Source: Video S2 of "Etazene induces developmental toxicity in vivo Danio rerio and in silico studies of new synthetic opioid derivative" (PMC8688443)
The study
The authors expose zebrafish (Danio rerio) embryos and larvae to ETZ, with morphine as the reference drug in the embryo toxicity test, and examine development, the heart and drug metabolism.

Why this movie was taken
It is a representative recording from the acute cardiac rhythm test. Larvae of the AB strain at 4 days post fertilization were habituated to microscope light and room temperature for 30 min, then kept in ETZ solution on the microscope; this one is listed as 200 µM ETZ after 40 min. Single bright view of one larva through the microscope ocular (bright disc on black), with no fluorescent marker described. The heart region was recorded at 30 fps for about 12 s. The authors measured pixel intensity over time in the atrium and the ventricle. No scale is given.

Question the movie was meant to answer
How do the atrium and ventricle beat, in rate and rhythm, in a larva after this acute treatment?

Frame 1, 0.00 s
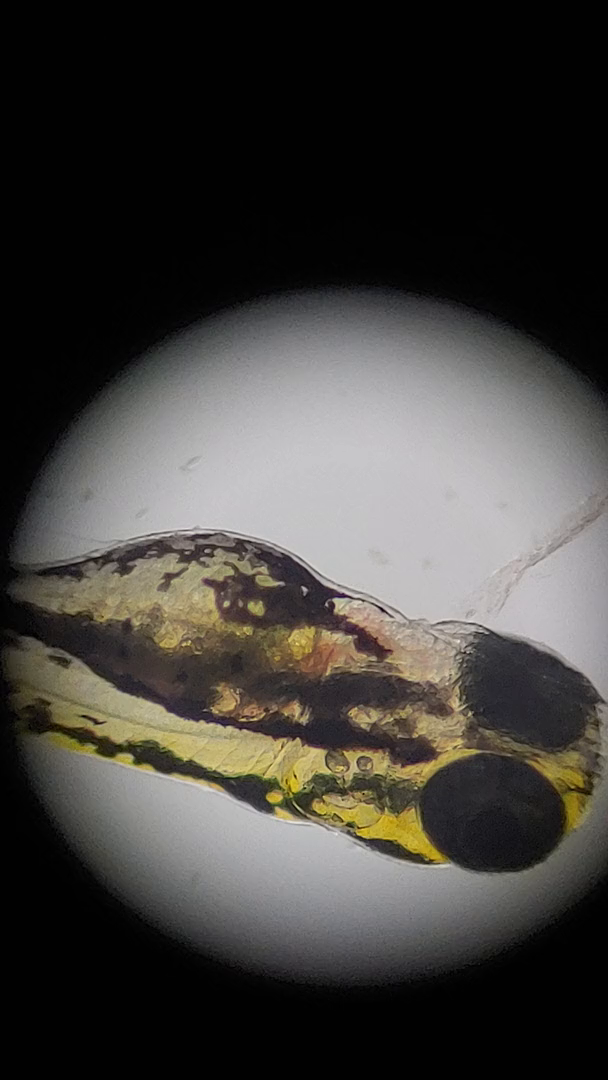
The heart of this 4-day-old zebrafish larva sits in the pericardial cavity on the ventral side, between the yolk and the head. At this age it is a two-chambered pump: pacemaker cells at the venous inlet excite the atrium, conduction slows at the atrioventricular canal so the ventricle can fill, and the ventricle then ejects blood toward the gills and body. Normally each atrial beat is followed by one ventricular beat, typically at two to three per second.

The experiment asks whether etazene, a potent µ-opioid receptor agonist, disturbs that rate or coupling. It could act through opioid receptors or directly on cardiac ion channels; in other zebrafish work, blocking the repolarizing hERG-type potassium current slows the heart and can make the ventricle skip atrial beats.

The larva lies obliquely, with both pigmented eyes and the paired otoliths of one ear in view. Hemoglobin tints the tissue between the yolk and the eyes, marking blood in and around the heart, although pigment cells and overlying tissue obscure the chamber borders. The ventral outline shows no obvious pericardial swelling, so gross fluid build-up is unlikely. One still frame cannot reveal rate, rhythm or which chamber is contracting.

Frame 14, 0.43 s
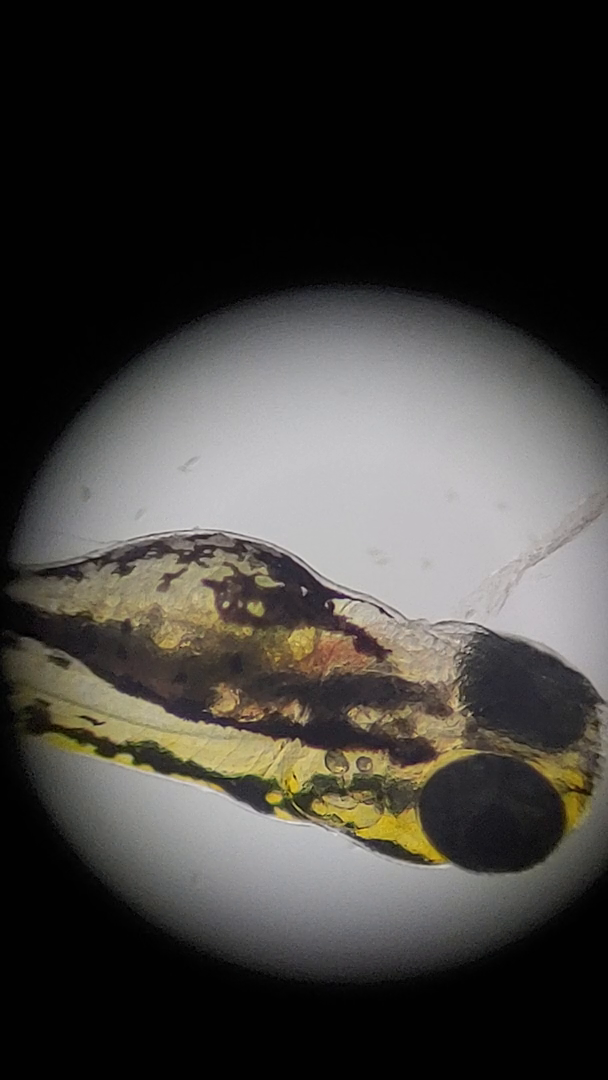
The heart is beating, and its two chambers are in roughly opposite phases at the start and end of this interval. At first, blood tints both the ventral part of the heart region, just under the body wall, and a smaller deep patch beside the yolk. By 0.43 s the ventral part has paled, while the deep patch is broader and more strongly tinted. From their positions, the ventral chamber is probably the ventricle, now emptied by contraction, and the deep one the atrium, refilling from the veins. The valve at the atrioventricular canal would normally stop blood flowing back between them, although it cannot be seen here.

The eyes and otoliths stay in place, so body movement does not explain the shift. The change shows that the heart still pumps blood in etazene, but less than one clearly resolved cycle cannot establish rate, regularity or whether every atrial beat reaches the ventricle.

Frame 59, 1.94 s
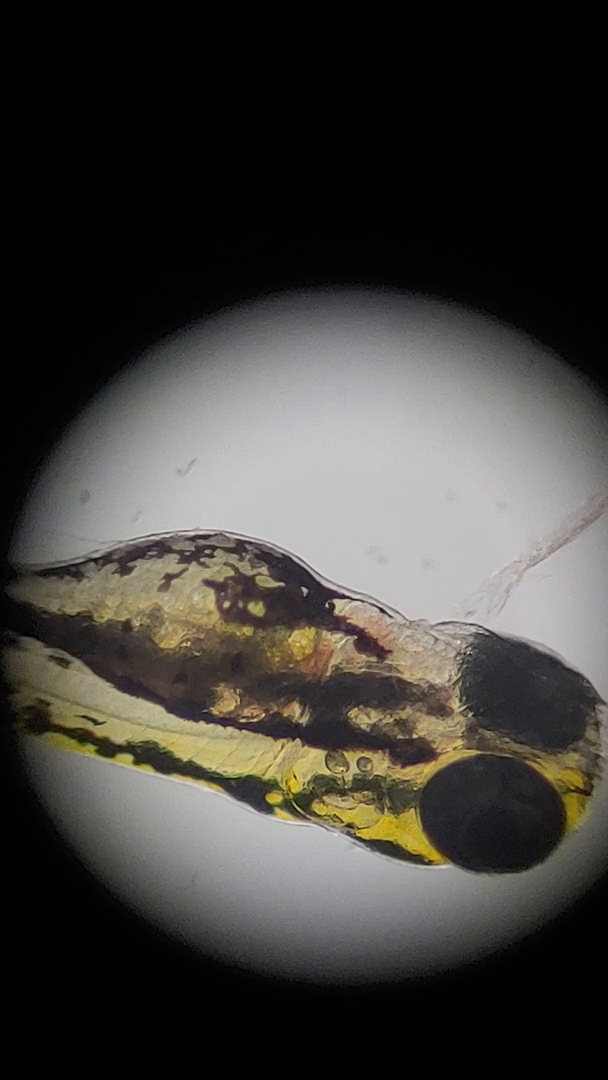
The heart's atrium contracts three times, but its ventricle ejects only once. The deep, probable atrium narrows at 0.57 s and drives blood into the pale ventral chamber, the probable ventricle, which fills within about 0.1 s. The ventricle then stays full and does not eject. At 1.27 s the atrium contracts again and adds a little more blood, and this time the ventricle begins to empty almost at once, is pale by about 1.6 s and stays pale until the atrium refills it at 1.94 s. Blood leaves the atrium just as it arrives in the ventricle, which strengthens the chamber assignment.

Atrial beats 0.70 and 0.67 s apart mean about 88 beats per minute, slow against the two to three per second typical at this age. The atrial impulse at 0.57 s apparently failed to trigger the ventricle, a dropped ventricular beat. A contraction too weak to move blood could look similar, but the filled ventricle shows no dip. One dropped beat does not yet establish a repeating pattern. The eyes and otoliths keep their places, so the larva's body is not moving.

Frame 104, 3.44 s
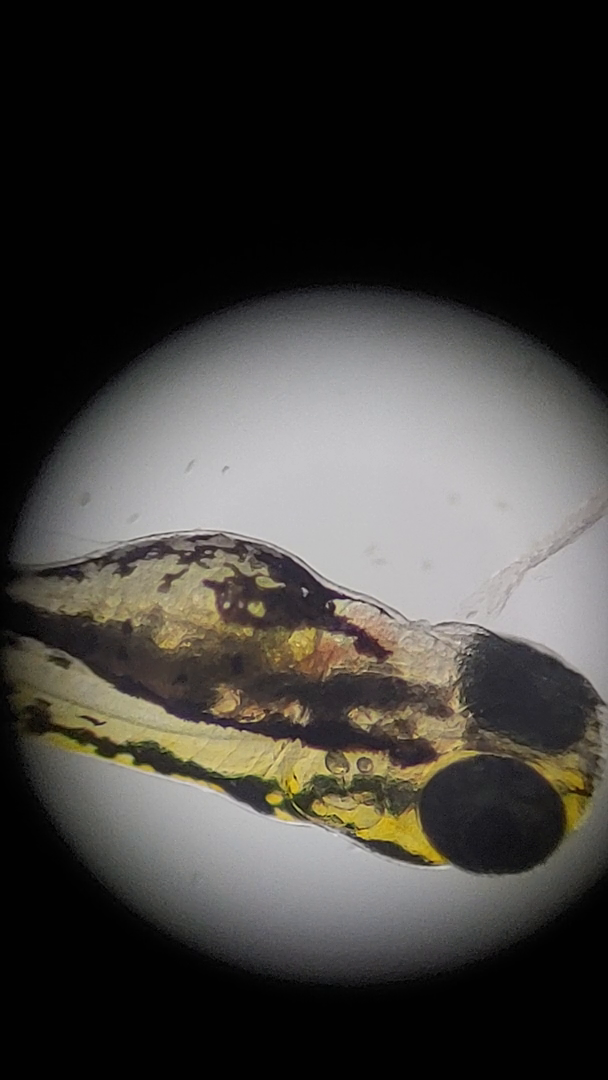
The heart repeats the pattern exactly: the ventricle answers one atrial beat and drops the next. After the atrial contraction at 1.94 s the probable ventricle stays full and does not eject while the atrium refills. The atrium contracts again at 2.64 s, tops up the full ventricle, and the ventricle then empties and is pale from about 2.94 s. It stays pale until the atrial contraction at 3.31 s refills it, and at 3.44 s it holds that blood while the atrium refills from the veins.

The atrial beats remain 0.67 to 0.70 s apart, so the pacemaker is slow but steady at about 88 beats per minute. The two ventricular ejections that follow atrial beats so far are about 1.35 s apart, near 44 per minute. Blood crosses to the ventricle with each atrial beat, so the valve passage is open and the failure lies in exciting or contracting the ventricle. This suggests two-to-one atrioventricular block, in which every second impulse arrives before the ventricle or the conducting canal has recovered. The movie shows motion and blood, not the electrical signal, so the site of block is a guess.

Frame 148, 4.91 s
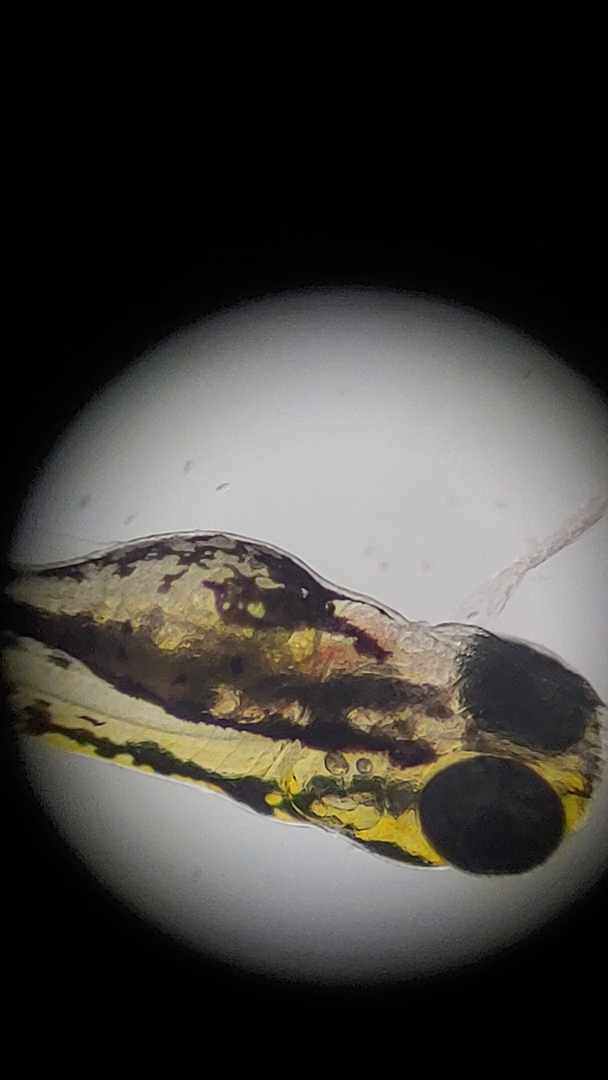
The heart completes another two-beat cycle. The probable ventricle still holds the blood it received at 3.31 s and does not eject until the atrium contracts at 4.01 s, about 0.7 s later. That atrial beat is conducted: the ventricle empties and is pale by about 4.3 s. It is still pale at 4.41 s, while the atrium has refilled broadly, and it regains blood only when the atrium contracts strongly at 4.68 s. From then to 4.91 s the ventricle stays full and the atrium refills.

The atrium appears to empty further when it contracts against an empty ventricle, as at 4.68 s, than against one already full, as at 4.01 s. A ventricle that skipped its ejection has little room for more blood, so the second atrial beat adds only a small top-up. Part of the skipped stroke is therefore probably recovered as a fuller next one, although the net output cannot be measured here. The spacing remains 0.67 to 0.70 s for the atrium and near 1.4 s for ventricular ejection, with no pause in either chamber.

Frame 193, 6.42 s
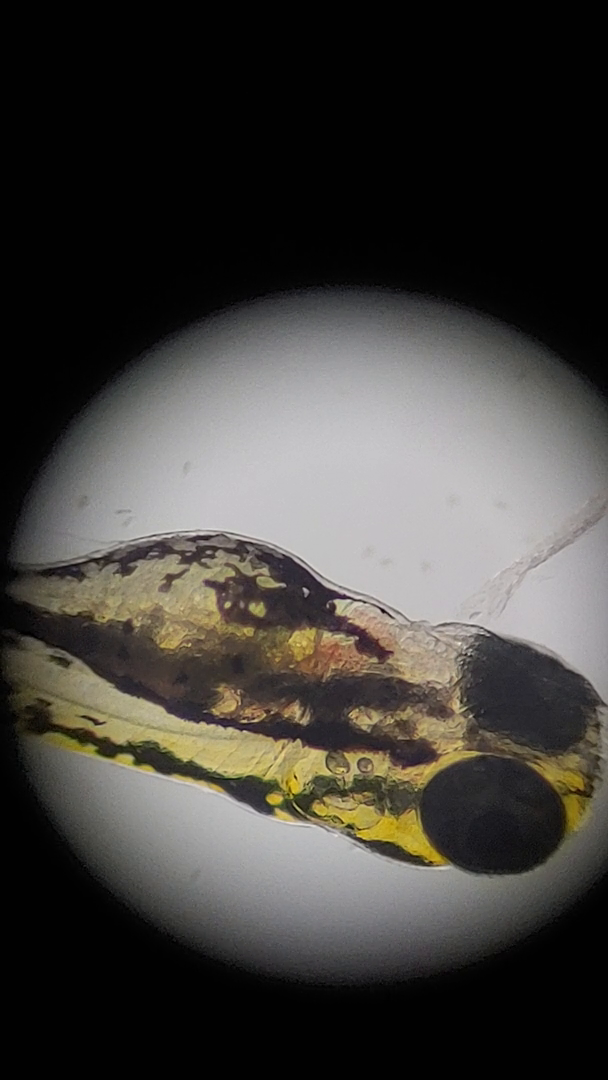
The heart keeps its alternation: the ventricle skips the atrial beat of 4.68 s and ejects after the next. The probable ventricle stays full from 4.91 s until the atrium contracts at 5.38 s, then empties and is pale by about 5.65 s. It stays pale while the atrium refills, until the atrial contraction at 6.05 s returns blood to it. By 6.42 s the atrium has partly refilled and the ventricle is still full, so the beat at 6.05 s has again not been followed by ejection.

The skipped ejections are real rather than missed between views, since an ejection leaves the ventricle pale for more than 0.3 s. The atrial rhythm continues undisturbed through conducted and dropped beats alike, which places the fault downstream of the pacemaker. In other zebrafish work, drugs that delay repolarization slow the heart and produce this two-to-one coupling (PMC7844309). A slowed atrioventricular canal could do the same, and tint alone cannot separate them.

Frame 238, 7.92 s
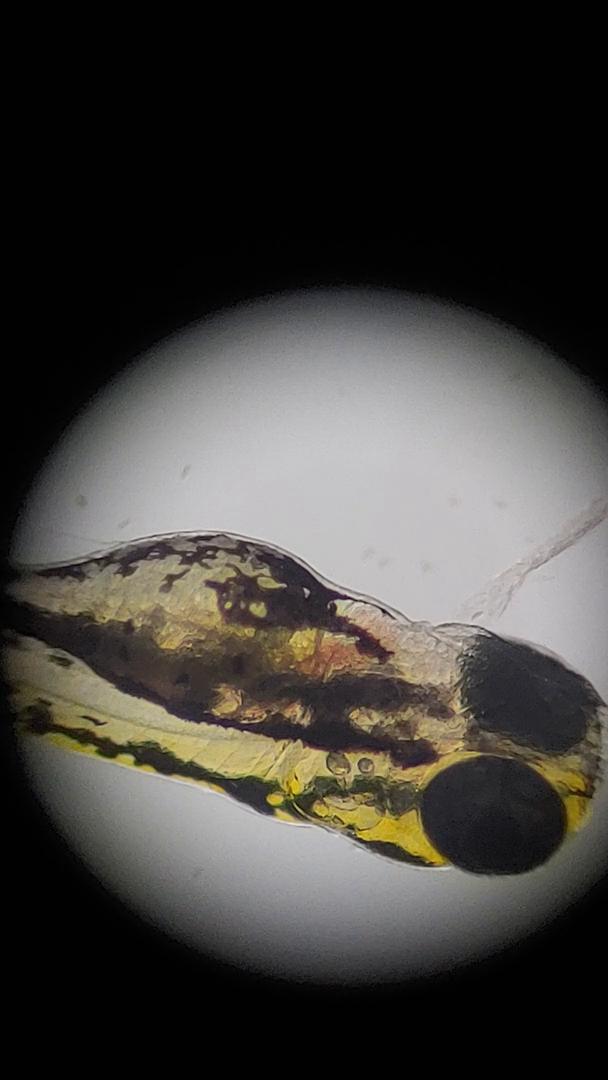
The heart completes one conducted and one dropped beat. The probable atrium contracts at 6.75 s, the already full ventricle takes a little more blood, then ejects and is pale by about 7.05 s. The atrium refills broadly and contracts at 7.42 s, refilling the ventricle. This second beat is not conducted: the ventricle stays evenly tinted through 7.69 and 7.92 s while the atrium refills behind it.

The ventricle can fill at 7.42 s, so its wall has already relaxed from the previous contraction, yet it does not respond to the impulse that should follow. This suggests that excitability recovers later than relaxation, as expected if repolarization of the ventricle or recovery of the canal is prolonged. The recovery time must lie between one and two atrial intervals, that is between about 0.7 and 1.4 s, because the next atrial impulse has been answered each time. The atrial spacing stays at 0.67 s here, so the rhythm is regular and about 88 per minute.

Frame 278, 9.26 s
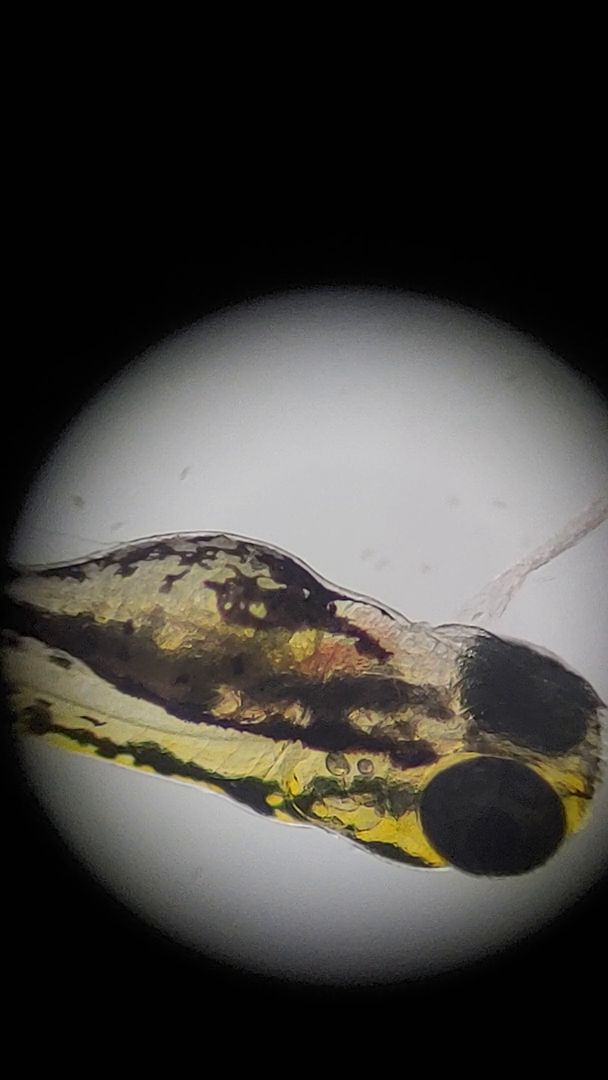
The heart continues in fixed two-to-one coupling. The ventricle has stayed full since the atrial beat at 7.42 s; the atrium contracts again at 8.09 s, and now the probable ventricle ejects and is pale from about 8.4 s. The atrium refills and contracts at 8.79 s, which refills the ventricle, but no ejection follows and the ventricle remains full at 9.03 and 9.26 s.

Conducted beats (8.09 s) and dropped ones (8.79 s) follow the same alternation as before, which supports a stable two-to-one block rather than irregular conduction failure. A progressive block, in which the delay lengthens until one beat drops, needs at least two conducted beats in a row to show itself, so its two-to-one form cannot be excluded from coupling alone. The delay from atrial to ventricular emptying is about the same in every conducted beat, near 0.24 s between their midpoints, so conduction is consistent when it succeeds. The atrium has not paused, and its interval stays at 0.67 to 0.70 s.

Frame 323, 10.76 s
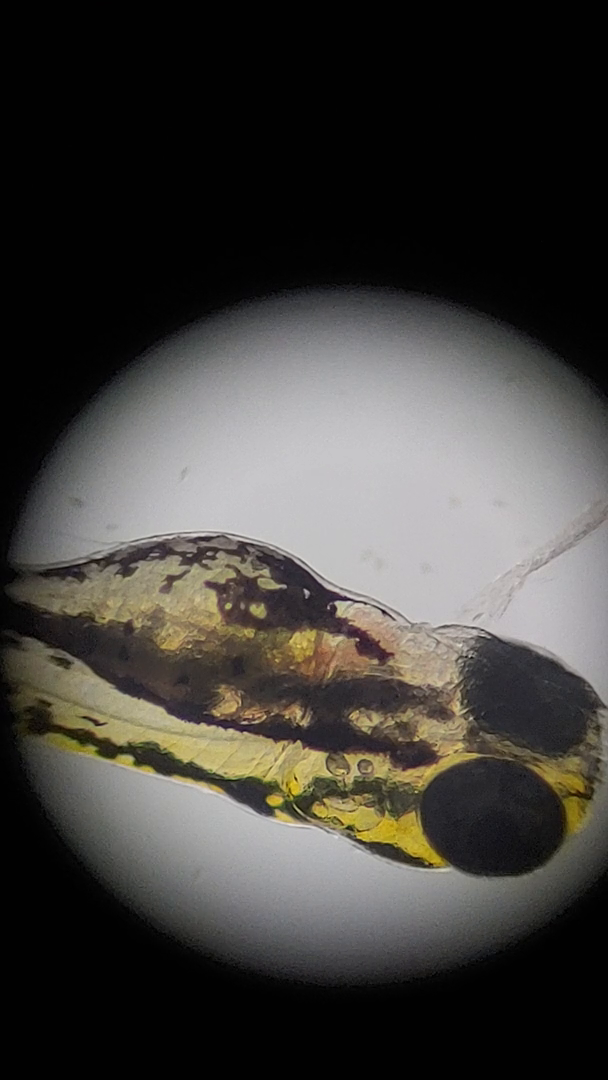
The heart passes through another full two-beat cycle. The atrium contracts at 9.46 s, and the probable ventricle, full since 8.79 s, ejects and is pale by about 9.76 s. It is still pale at 10.03 s, when the atrium is broad and just about to contract. The atrial beat at 10.13 s refills the ventricle, which then stays full through 10.76 s without ejecting, while the atrium refills and begins its next contraction at the end of the interval.

The ventricle stays pale from about 9.76 s to 10.03 s because it is waiting for the next atrial beat, not because a second ejection has occurred. Filling in this heart therefore depends largely on atrial contraction, with little passive inflow visible before it. Dropped ejections come at every second atrial beat, which is what two-to-one block predicts. The atrium keeps its spacing of 0.67 s, near 88 per minute, and the ventricle ejects about every 1.36 s, near 44 per minute.

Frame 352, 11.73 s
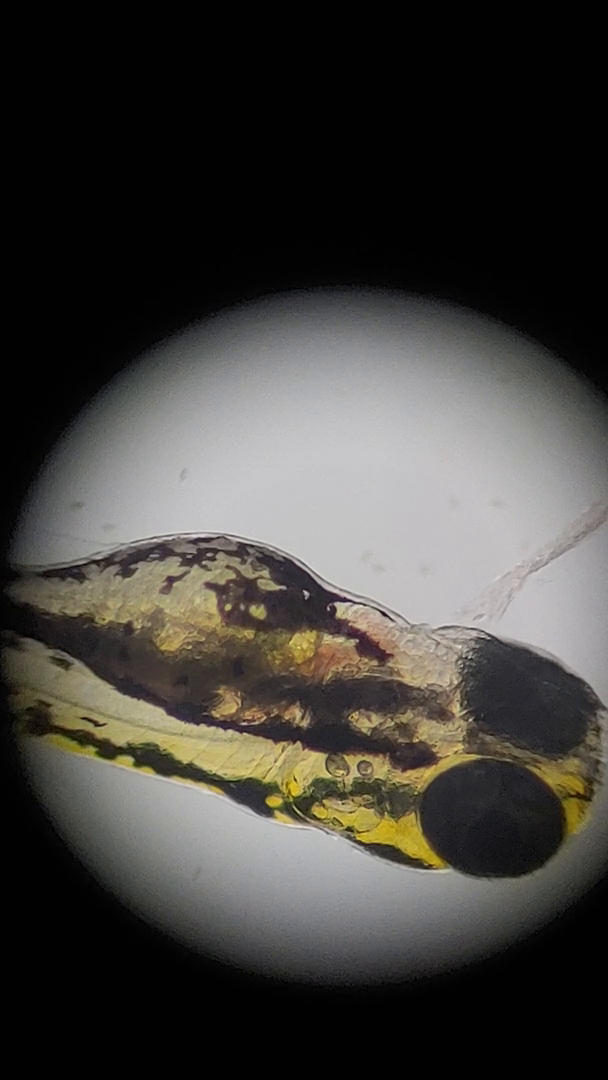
The heart completes one more conducted beat and one more dropped one. The atrium contracts at 10.80 s, and the probable ventricle, full since 10.13 s, ejects and is pale from about 11.1 to 11.4 s while the atrium refills. The next atrial contraction, at 11.50 s, refills the ventricle, which remains full at 11.73 s, when an ejection would already be well under way if this beat had been conducted.

The atrium has beaten steadily at about 88 per minute and the ventricle at half that, about 44 per minute. The atrial interval is too constant for an irregular pacemaker, and no extra atrial beat falls between these contractions. The coupling is therefore two-to-one atrioventricular block in what the chambers do. Delayed ventricular repolarization is a plausible cause, because the ventricle would still be refractory 0.7 s after its last excitation, but slow recovery of the atrioventricular canal fits equally well. Attributing the rhythm to etazene needs untreated larvae filmed at the same temperature, since temperature also sets heart rate.

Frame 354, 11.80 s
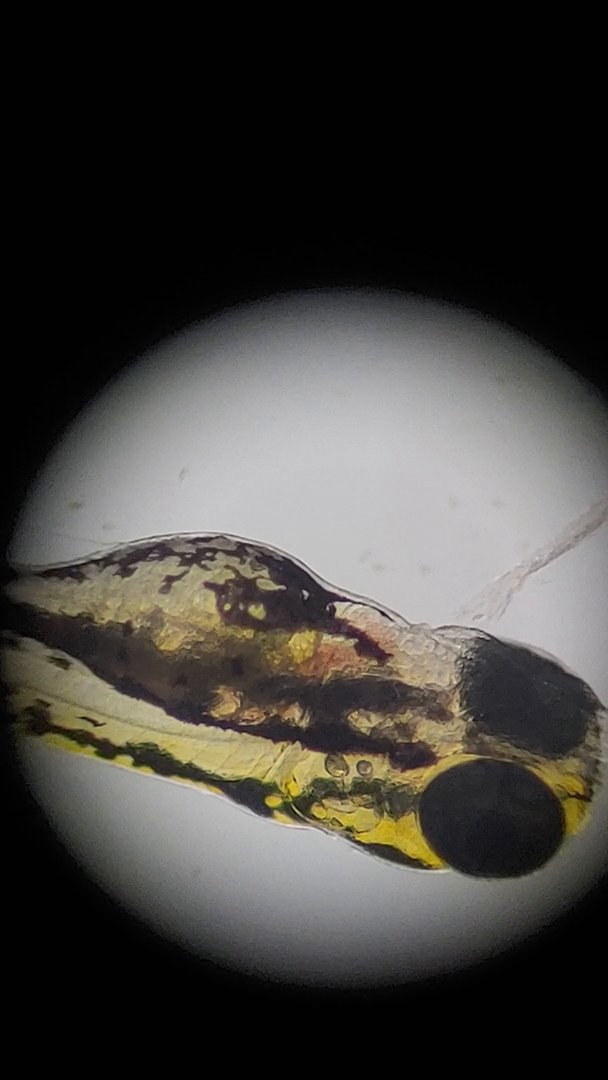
The heart is refilling its atrium while the ventricle holds the blood delivered at 11.50 s. Over these 0.07 s the tint in the probable ventricle stays level and the deep atrial patch broadens a little, as venous blood returns. The trunk, eyes and otoliths do not move, so the change in the heart region is not body movement.

The ventricle has not ejected 0.30 s after the atrial contraction, whereas after the conducted beat at 10.80 s it was nearly empty by the same stage. This is what the preceding dropped beats looked like, so the beat at 11.50 s has very probably been dropped too, keeping the two-to-one alternation. A slowly recovering ventricle or canal, still refractory when the impulse arrived, would explain it. The interval is too short to add to the rate estimate.

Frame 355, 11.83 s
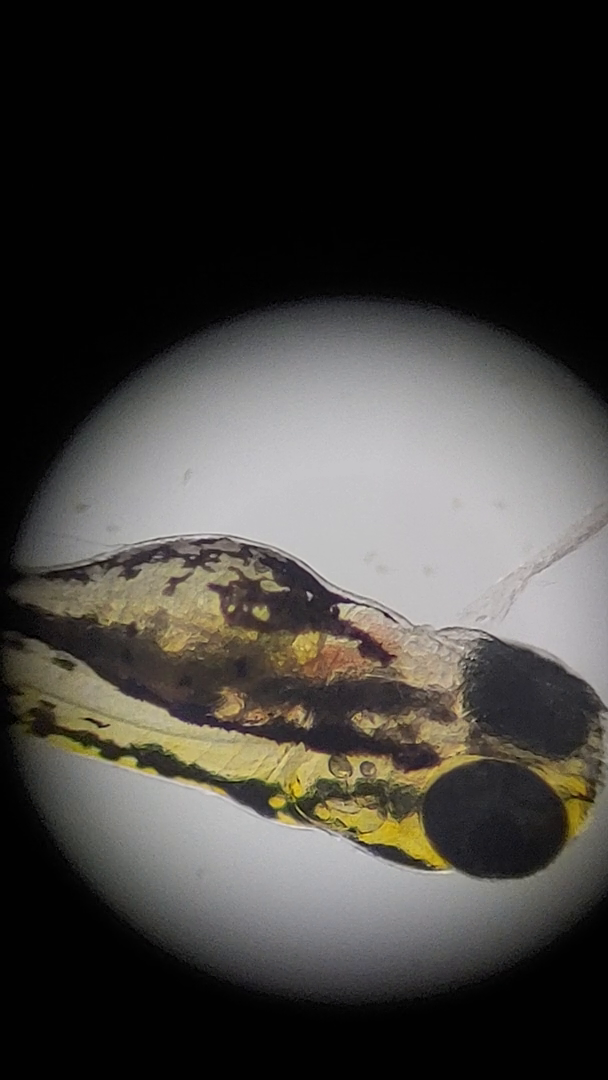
The heart shows no new phase over this 0.03 s, a small fraction of one beat. The probable ventricle still holds blood beneath the body wall, and the atrium is still refilling from the veins. The whole larva shifts rigidly as the edge of the view jumps, so this is camera movement rather than a twitch.

The ventricle has not emptied 0.33 s after the atrial contraction at 11.50 s, later than ejection has been nearly complete after every conducted beat. A late ejection is therefore unlikely, and the beat fits the dropped half of the two-to-one pattern. Both chambers remain active in etazene, the atrium near 88 beats per minute and the ventricle near 44.

